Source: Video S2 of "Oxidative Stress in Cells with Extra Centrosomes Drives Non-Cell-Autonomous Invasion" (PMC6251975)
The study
The authors ask whether cells with extra centrosomes affect neighbouring cells. Donor human mammary epithelial cells (MCF10A.PLK4) are given doxycycline (DOX) to switch on PLK4 transiently, which produces extra centrosomes. The DOX is washed out, serum-free medium is conditioned on the donors, and this medium is put on recipient MCF10A cells.

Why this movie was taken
It follows live recipient acini (multicellular structures formed by MCF10A cells in 3D culture, in a Matrigel and collagen-I mix) at day 4 after treatment with conditioned medium from donors with extra centrosomes (+DOX). The control movie uses medium from donors with normal centrosome number (−DOX). Single panel, phase contrast, no fluorescent marker; 10× objective, one image every 10 min for about 44 h. No scale bar or clock is visible in the frames supplied.

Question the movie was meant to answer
How do the shape, position and surroundings of the acini change, if at all, over time in this medium?

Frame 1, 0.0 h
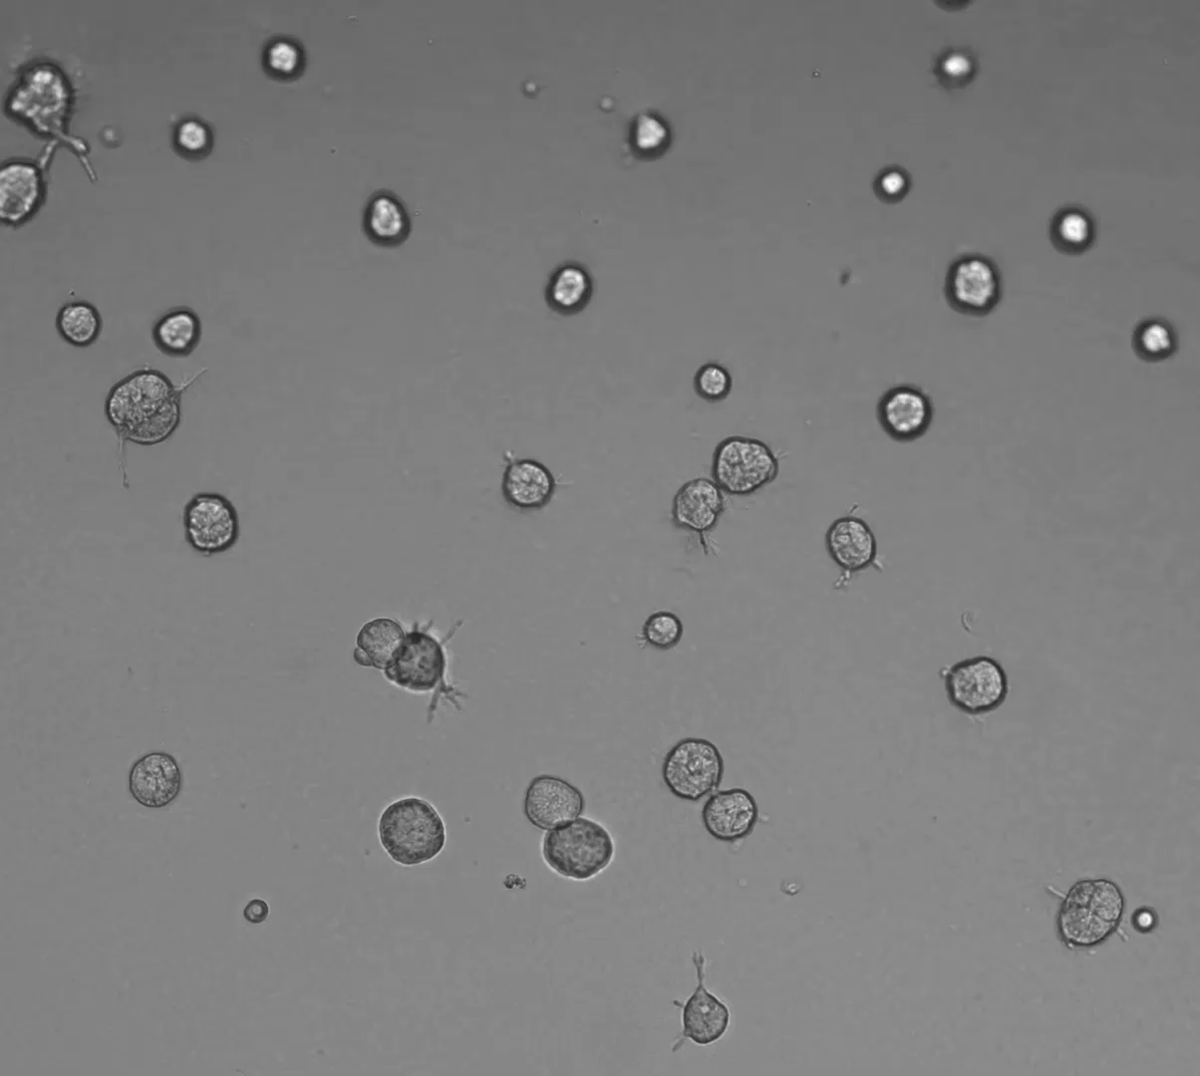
Each rounded body is a recipient MCF10A acinus, a small ball of mammary epithelial cells grown from one or a few founders. In MCF10A cultures generally, E-cadherin junctions hold the cells together, while integrins on the outer cells bind the laminin-rich matrix. This anchors basal polarity and normally favours a smooth, compact sphere. Collagen I makes the gel more permissive for invasion, where cells use actin-driven protrusion, traction and often matrix proteolysis to break out. The recipients are exposed only to what donors with extra centrosomes released, so the test is whether soluble signals can change neighbours' behaviour.

At day 4 the population is already mixed. Many acini are round with intact borders, their cells packed into a granular mass, and several sit in contact as pairs. Others have begun to extend protrusions: fine spikes on several spheres, branched processes from one member of a touching cluster, a long process drawing one acinus into a teardrop, and extensions lying between two neighbouring acini. The smooth outline has therefore been broken before filming starts, probably by leading cells probing the matrix. One frame cannot show whether these extensions are growing or retracting, or whether the medium caused them; that needs the −DOX control. The bright, dark-rimmed acini probably lie at another depth, rather than in a different state.

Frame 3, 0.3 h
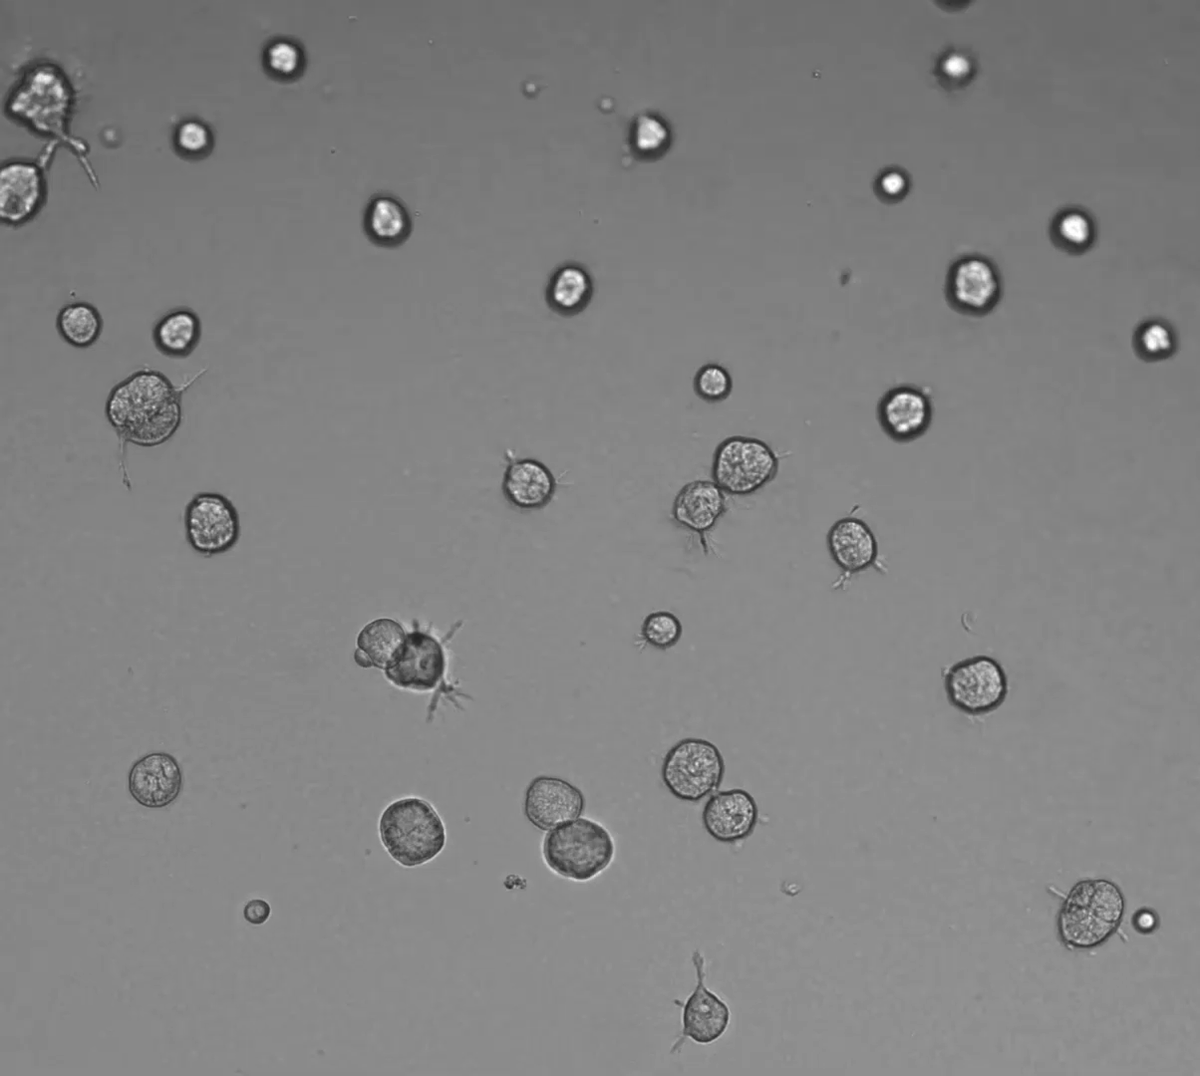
The acini keep their shape and place over these 20 minutes, while the thin protrusions at their surfaces are already being remodelled. The process extending from the gap between the two neighbouring acini near the edge of the field reaches slightly farther into the gel, and the branched process on the dark member of the touching cluster also seems to lengthen a little. On the small oval acinus with several spikes, the fine tips shift while the body stays nearly still.

This split in speed fits how epithelial cells probe a matrix. Actin assembly and turnover can reshape a protrusion within minutes, whereas moving a whole acinus requires sustained traction by many adherent cells and deformation or clearing of the gel. The round acini remain compact, so there is no sign yet that their cell-cell adhesion is loosening. Twenty minutes is too short to tell persistent invasion from protrusions that extend and then retract.

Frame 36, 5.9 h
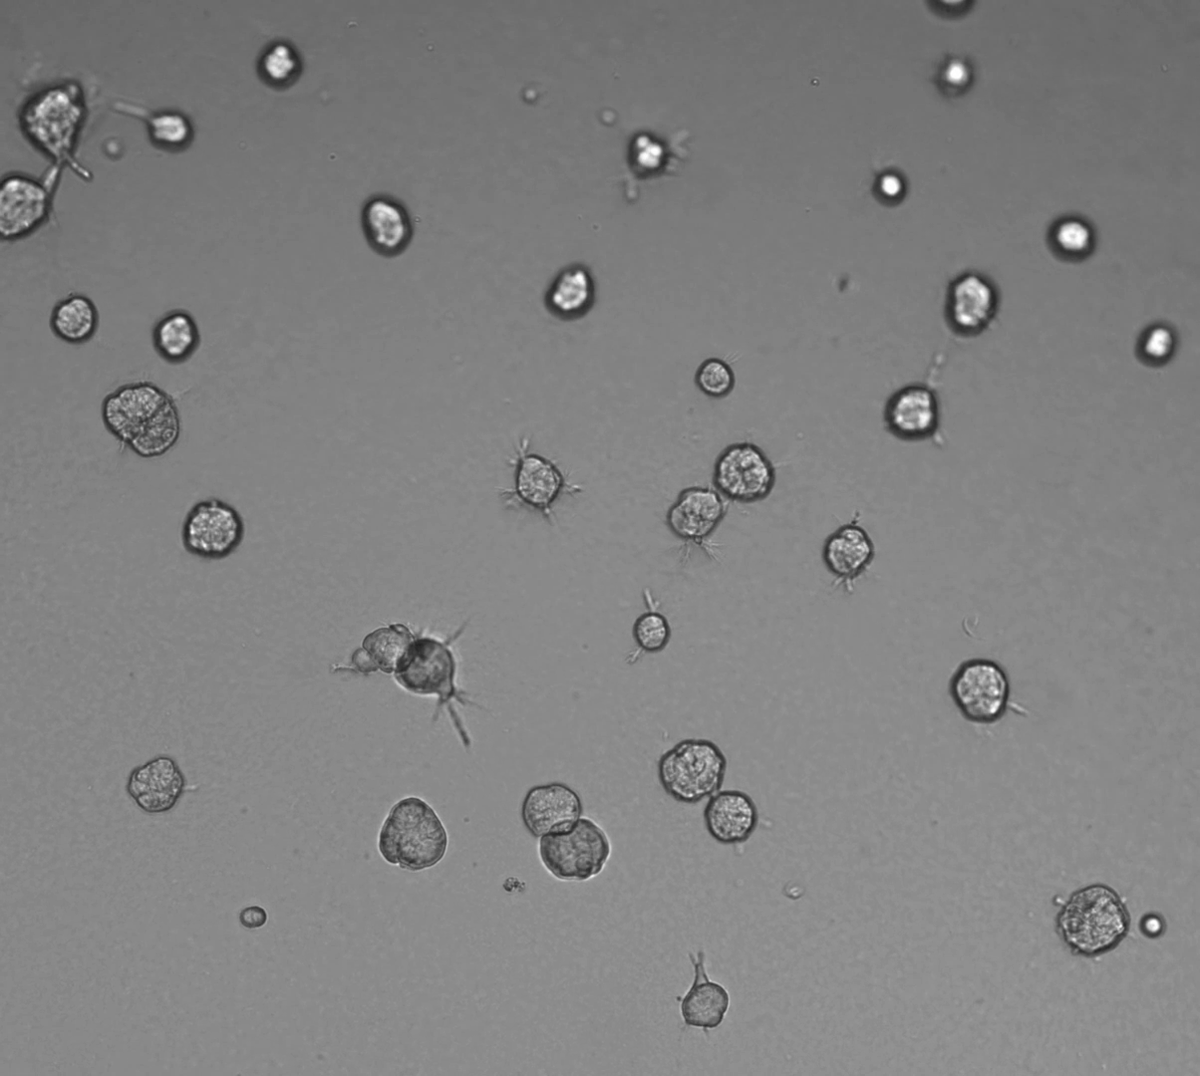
More acini now probe the gel, but invasion is patchy and reversible, with extension and retraction running side by side. A round acinus near the large bridged pair starts a process at about 1.2 h, lengthens it within an hour, then shifts its body the same way. Its leading cells have probably anchored the tip to matrix and pulled the rest along by actomyosin traction. Another acinus extends a process toward a neighbour over several hours, and the small acinus below the central pair becomes bipolar.

Meanwhile, the large acinus that carried two long processes withdraws most of both and develops a cleft between two lobes. The large acinus near the opposite edge shortens its spikes to stubs, and the process between the bridged pair, which seemed to lengthen earlier, has shortened. Such extensions were therefore not committed invasion.

Several bodies change contour without shedding cells, suggesting that cells rearrange while adhesion holds. Many acini stay compact, so responsiveness probably varies, although the medium's contribution still needs the control.

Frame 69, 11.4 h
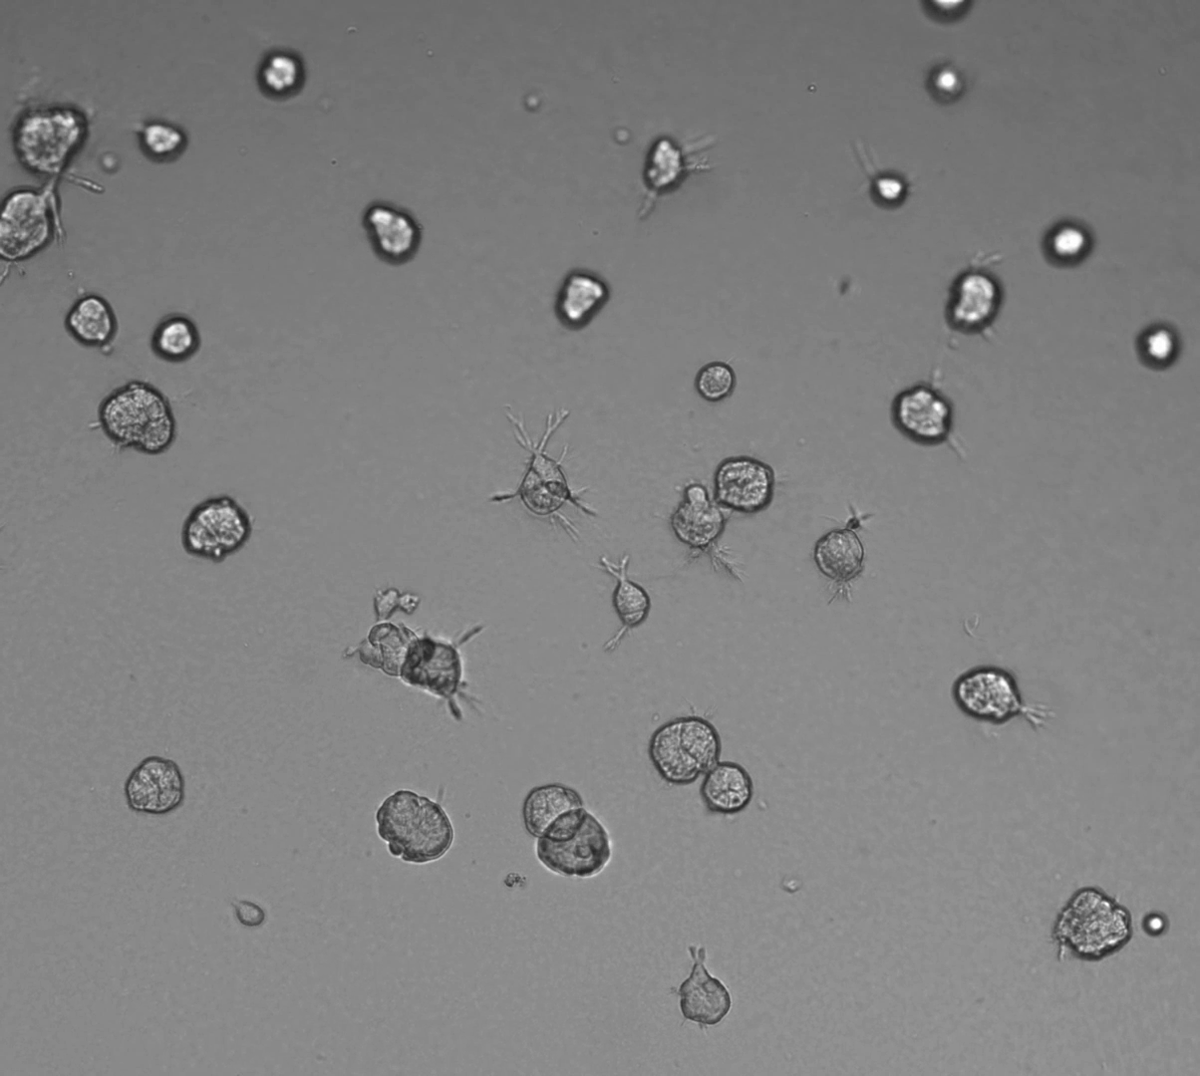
Invasion is now becoming sustained in a subset of acini, while others still withdraw. The spiky acinus near the centre lengthens and branches its processes over the whole interval, and its body turns angular as if pulled from several sides. The small bipolar acinus forks its front process, stretches into a spindle and moves more than half of a large acinus's width toward the fork, probably because integrin-anchored tips bear traction while the rear still holds. The acinus near the far edge has moved much less: its single process becomes a fan, and its body tapers toward it mostly in the last hour.

The gel itself may already be under load. The unlinked pair below the centre shifts almost half an acinus width upward toward the spiky acini, while a small free body above them shifts downward. Opposite motions cannot be sample drift and suggest matrix being drawn inward, though uneven gel settling is possible.

Adhesion may be loosening locally. One member of the central pair pushes out a rounded lobe, and by about 10 h small rounded bodies appear beside the touching cluster. These could be escaping cells, blebs or dying cells; phase contrast cannot tell.

Reversal continues: the acinus beside the large bridged pair withdraws most of its long process by 7.7 h, and the dark cluster member's long process shortens. Several acini remain compact.

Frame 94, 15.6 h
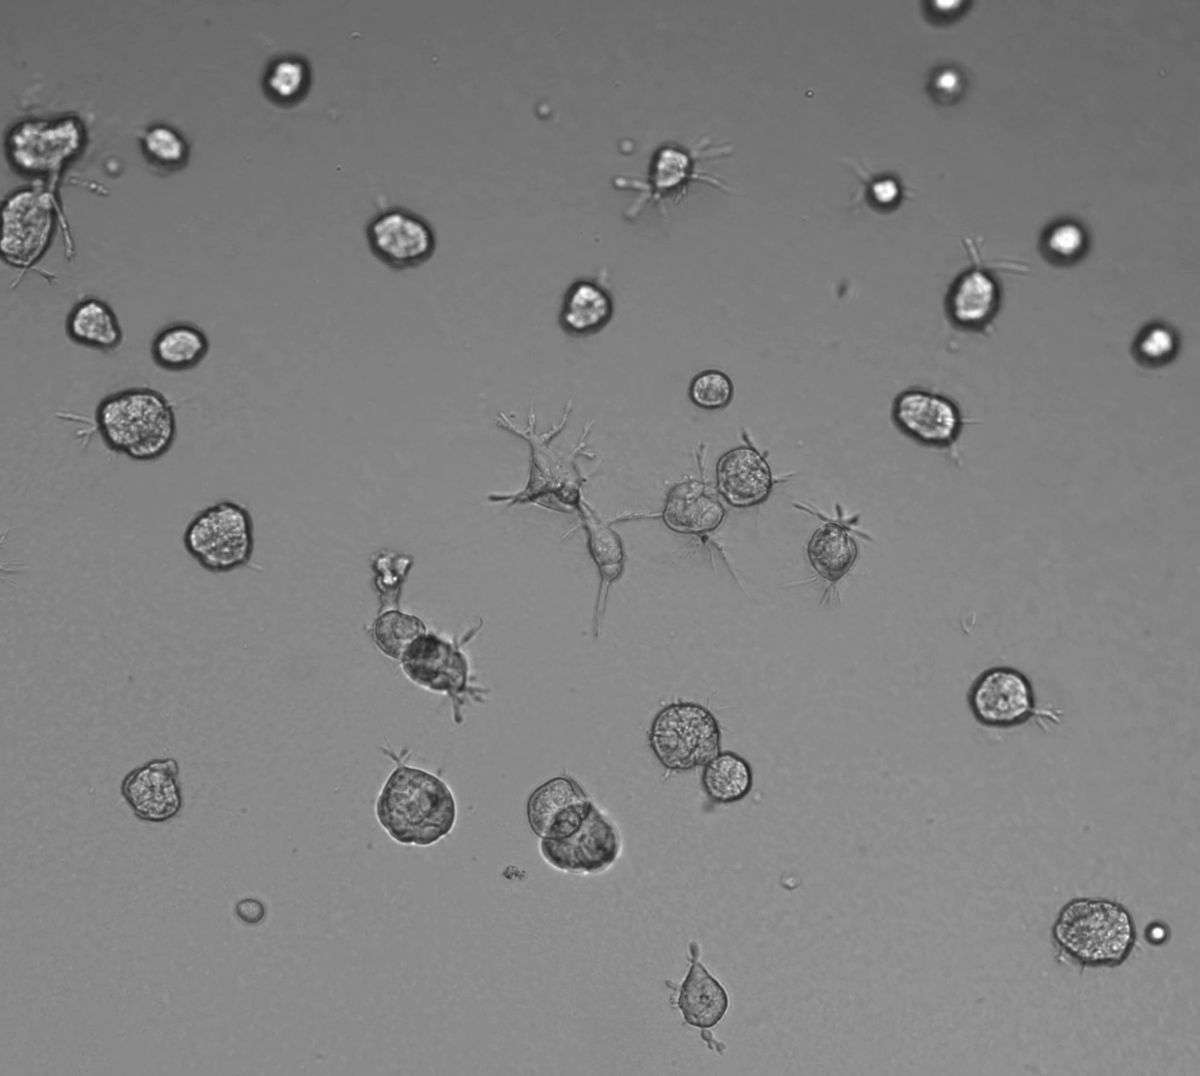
Neighbouring acini are now joining, so invasion begins to build a network. The spiky central acinus and the spindle-shaped one extend processes toward each other, meet by about 12.4 h, and then thicken the link into a cell-bodied bridge as the spindle is drawn in. Faint straight lines run between them before they touch; these could be fine processes or collagen pulled into alignment. From about 14.3 h, a member of the central pair sends a thin process to the same junction. Traction along aligned collagen could guide such meetings, though chance contact or local cues are possible.

The small bodies beside the touching cluster are better read as live, attached cells: they line up into a strand that is longest near 13.4 h, then shortens, and its tip rounds up brightly. That rounding could be contraction, division or early death.

Adhesion still restores shape elsewhere. The pair member reabsorbs its lobe, the scalloped large acinus smooths by 13.4 h, then sprouts fresh spikes, and the far-edge acinus rounds up again after its body catches up with its fan, which persists. Compact form and probing can therefore coexist or interchange.

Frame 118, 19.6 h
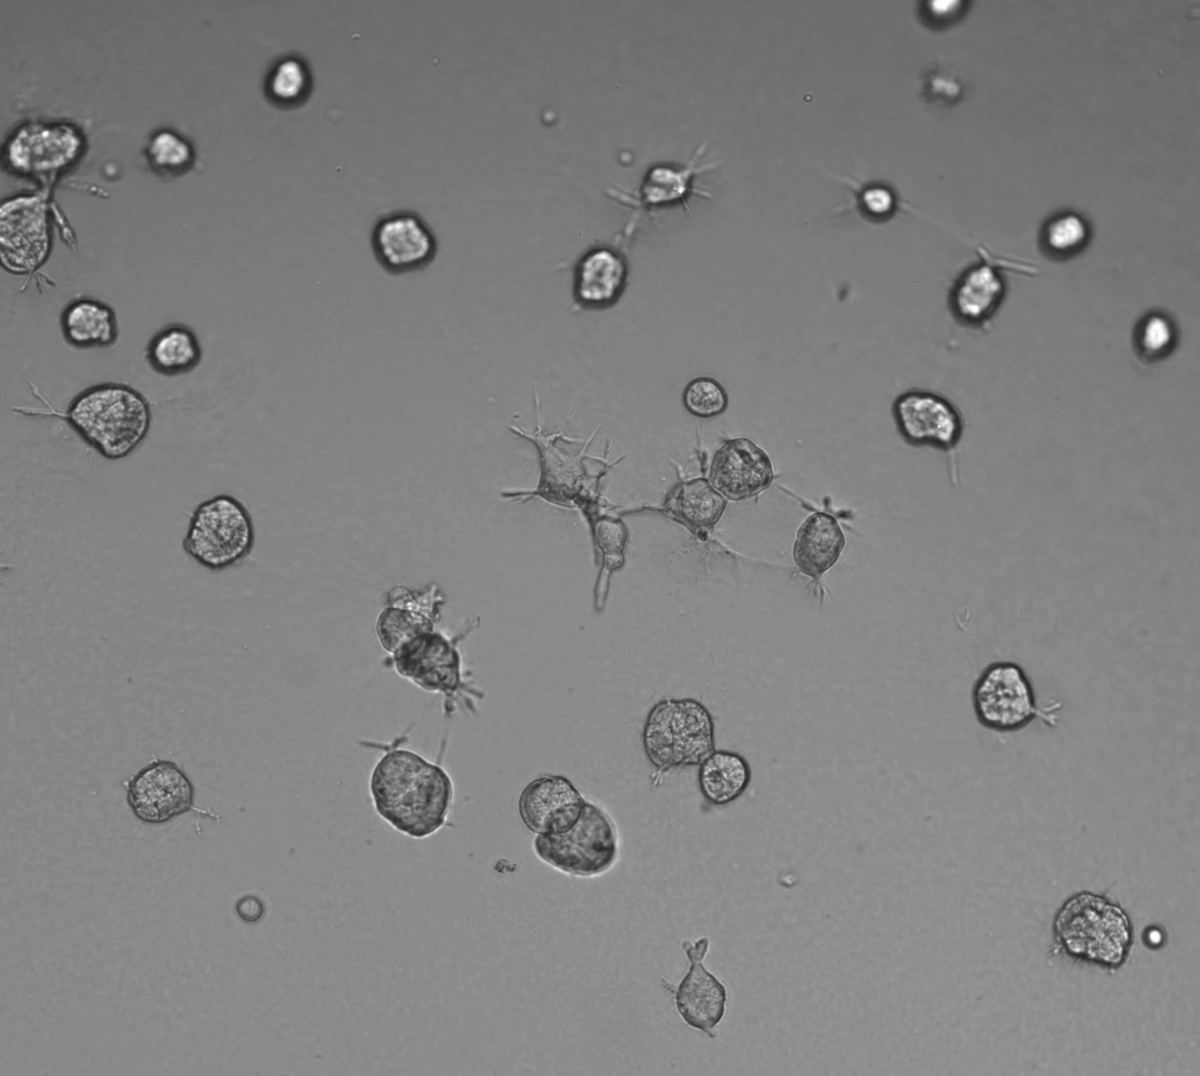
Acini are now linking across much of the field, and the links appear to bear load. The central pair gains two connections to its spiky neighbour by about 17 h; that neighbour then becomes oval and shifts slightly toward the pair. Near the upper spiky acinus, a compact acinus joins one of its processes by about 18.3 h and moves toward it, shortening the gap. A finer link spans two other acini from about 17 h, and the dark cluster member meets the large acinus below by 19 h. Straight links and approaching bodies suggest actomyosin tension transmitted through cells and probably the collagen between them; overlap at different depths could mimic some contacts.

Contact is not required for movement: the large acinus near the bridged pair tapers and advances toward its own free process.

The bright-tipped strand is drawn back onto its cluster by about 18 h, then spreads as an irregular cap. This favours contraction over escape or death, with cells still attached.

One small, compact acinus at the field's margin has a different fate: at about 18.5 h it breaks into several bright lumps within a single 10-minute step, then dims. It lies out of focus, so death by rupture and abrupt cell spreading cannot be told apart.

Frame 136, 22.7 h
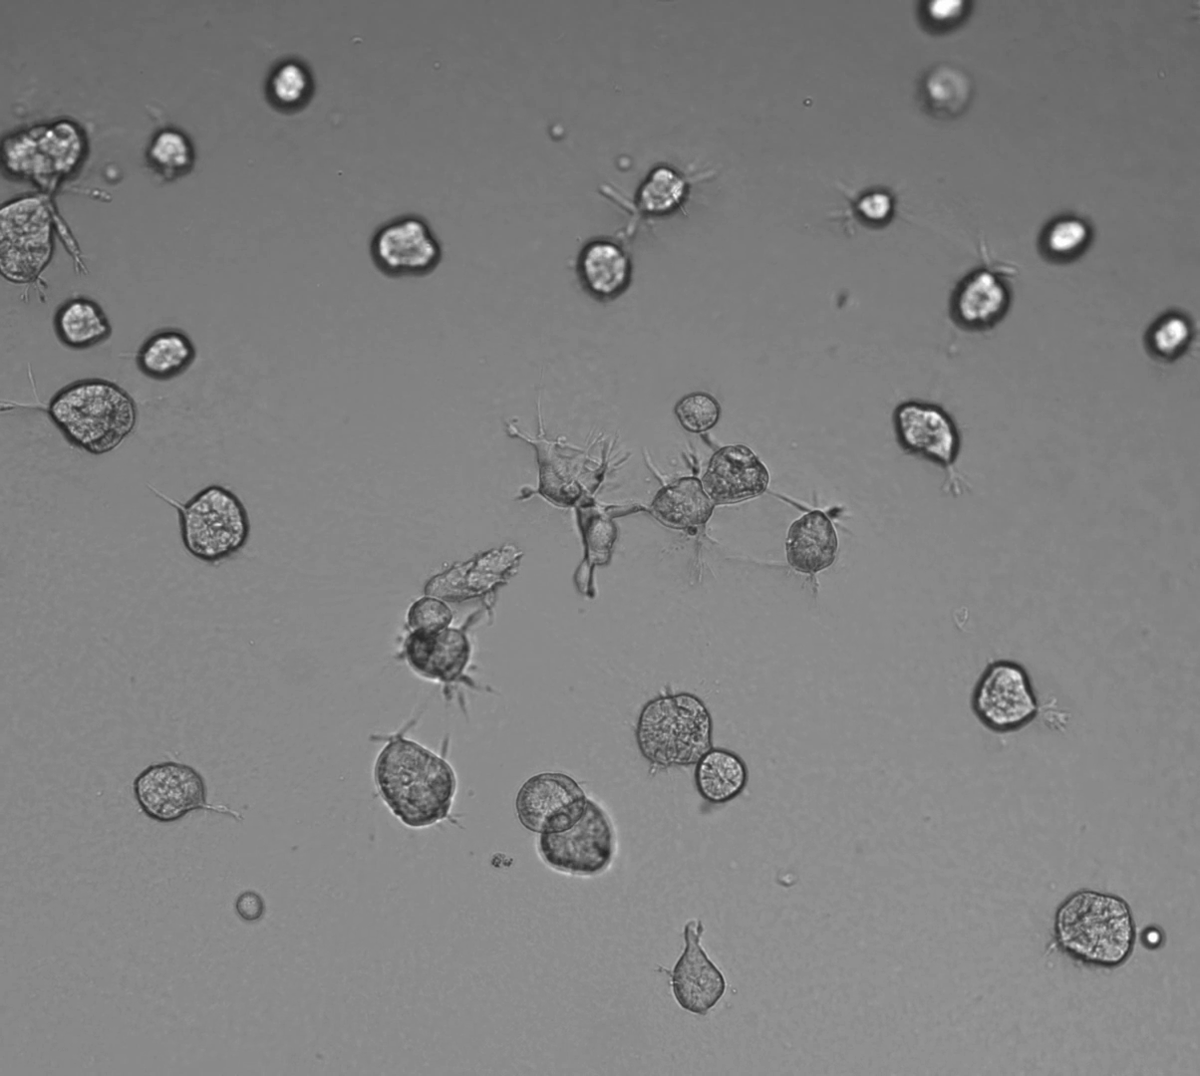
The cells of the irregular cap now invade collectively, and the rest of their cluster follows. From about 20.7 h they stretch into a rough-edged, multicellular tongue pointing toward the spiky central acinus, while the round and dark members shift the same way. The tongue stays attached, so leading cells are probably gripping matrix and pulling through retained junctions; attraction to the acinus ahead is only a guess. The cluster's link to the large acinus below now shows a gap, so that contact was temporary.

In the central network, the small round acinus above the pair becomes joined by a short stalk and moves closer, and the bridge between the pair and the spindle shortens, consistent with continuing tension.

Elsewhere, single acini invade without contact. A previously compact one extends a fine process from about 20.7 h and becomes pointed at its base, while the isolated lowest acinus turns its fork into a single neck and advances along it. Others remain compact.

